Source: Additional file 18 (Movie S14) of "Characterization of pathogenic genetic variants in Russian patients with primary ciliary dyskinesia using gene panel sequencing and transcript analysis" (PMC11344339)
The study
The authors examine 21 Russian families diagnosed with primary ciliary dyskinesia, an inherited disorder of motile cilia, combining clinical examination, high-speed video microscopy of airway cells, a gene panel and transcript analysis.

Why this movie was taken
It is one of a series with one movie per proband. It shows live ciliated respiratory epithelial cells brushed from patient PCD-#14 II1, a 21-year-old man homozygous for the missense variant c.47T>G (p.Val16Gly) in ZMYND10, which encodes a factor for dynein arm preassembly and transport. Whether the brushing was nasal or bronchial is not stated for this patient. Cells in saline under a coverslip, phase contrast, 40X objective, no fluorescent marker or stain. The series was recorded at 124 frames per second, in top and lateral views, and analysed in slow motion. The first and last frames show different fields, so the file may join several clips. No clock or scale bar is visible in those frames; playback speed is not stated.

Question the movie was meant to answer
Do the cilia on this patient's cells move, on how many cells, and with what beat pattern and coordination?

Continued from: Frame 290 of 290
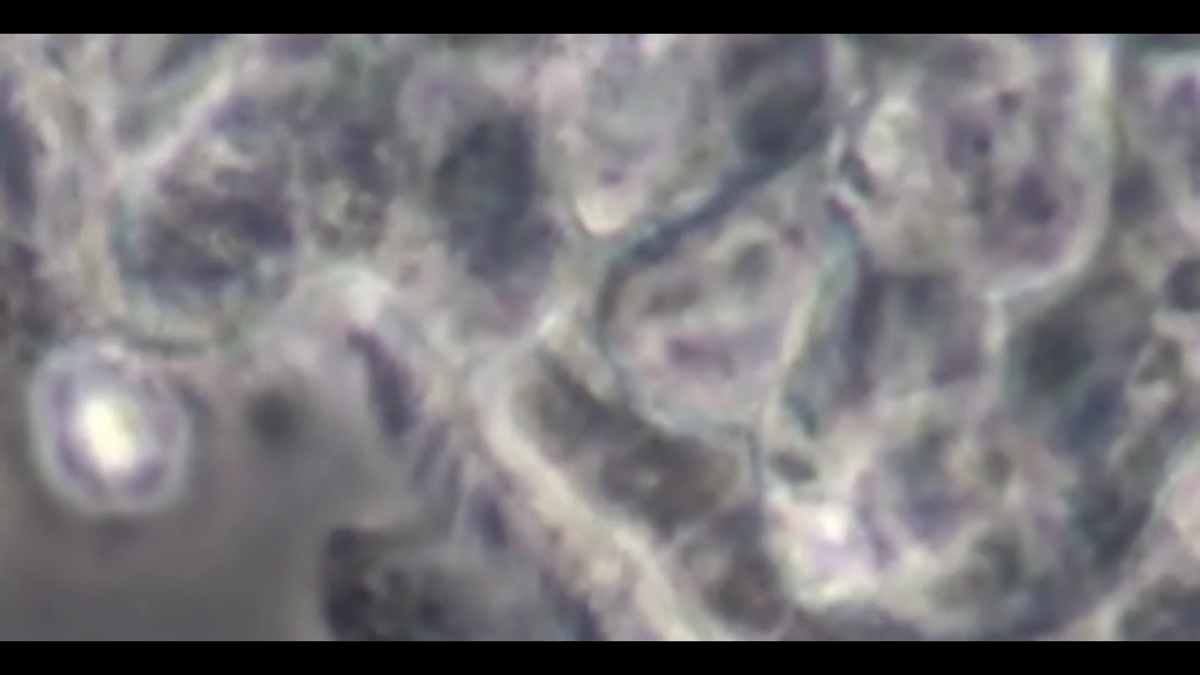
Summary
Airway cilia bend when dynein arms slide neighbouring axonemal doublets. ZMYND10 helps assemble those arms in the cytoplasm, so in other patients and models its loss usually leaves cilia built but nearly motionless. These cells, homozygous for p.Val16Gly, bear cilia that beat rhythmically.

In the first field (frames 1–145), middle shafts of the tuft bundle near frames 30, 63, 96 and 128, and the upper shafts follow with a lag. One cycle takes about 33–37 frames. The lowest shafts hardly move. Cilia beneath the elongated neighbouring cell sway at a similar pace, and a probable ciliated edge farther along cycles in about 28 frames. A cut at frame 146 brings a second group of cells. Cilia in its cleft make twelve swings of roughly a quarter turn, about 12 frames each, while cilia beside them move more slowly.

Sustained bending on nearly still cells suggests some working dynein, although arms cannot be seen here. A mild in-frame Zmynd10 change in mice also leaves cilia beating, whereas null alleles stop them [PMC6044906]. Neighbouring bodies rock but show no net transport.

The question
The movie answers partly. Do the cilia move? Yes, in both fields and throughout.

On how many cells? Not as a fraction. At least two edges in the first field and several stretches of border in the second carry moving cilia, but many cells show none to judge.

Beat pattern? Partly. The first tuft leans and regroups slowly around an outward posture. The cleft cilia swing widely, with outward and return phases of similar length, so no fast effective stroke stands out in this view. If every recorded frame were kept at 124 per second, the rates would be about 10 Hz in the cleft and 3.5 Hz in the first tuft; one healthy series averaged about 10 Hz [PMC7545929]. Playback speed is unstated and the clips might differ, so these are conditional.

Coordination? Shafts move together locally, but not along a whole edge. In the second field neighbouring stretches repeat at about 12, 20 and 45 frames, which one travelling wave cannot explain.

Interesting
1. Cilia on one cleft beat at several different rates within the same clip, so playback speed cannot cause it. Cell-to-cell differences in assembled dynein could explain this, as could brushing damage or fluid load. I am confident of the different periods and unsure of the cause. Frequency mapping of whole edges, then DNAH5 and DNALI1 staining of the same cells, would test it.

2. The first tuft parts repeatedly at one place, its two groups take turns, and the lag between them seems to lengthen. A cell boundary with weak coupling would do this. I am sure of the split, less sure of the changing lag with only four cycles. A longer recording with membrane labelling would settle it, and basal-foot staining would show whether the nearly still lowest cilia are misaligned.

3. The granular body in the second field rocks in about 14–16 frames, close to but out of step with the faster cleft cilia. Its own cilia or a neighbouring slower border might drive it. I am confident of the rocking and unsure of the source. Refocusing on its surface, with tracer beads for flow, would test this and whether any net transport occurs.

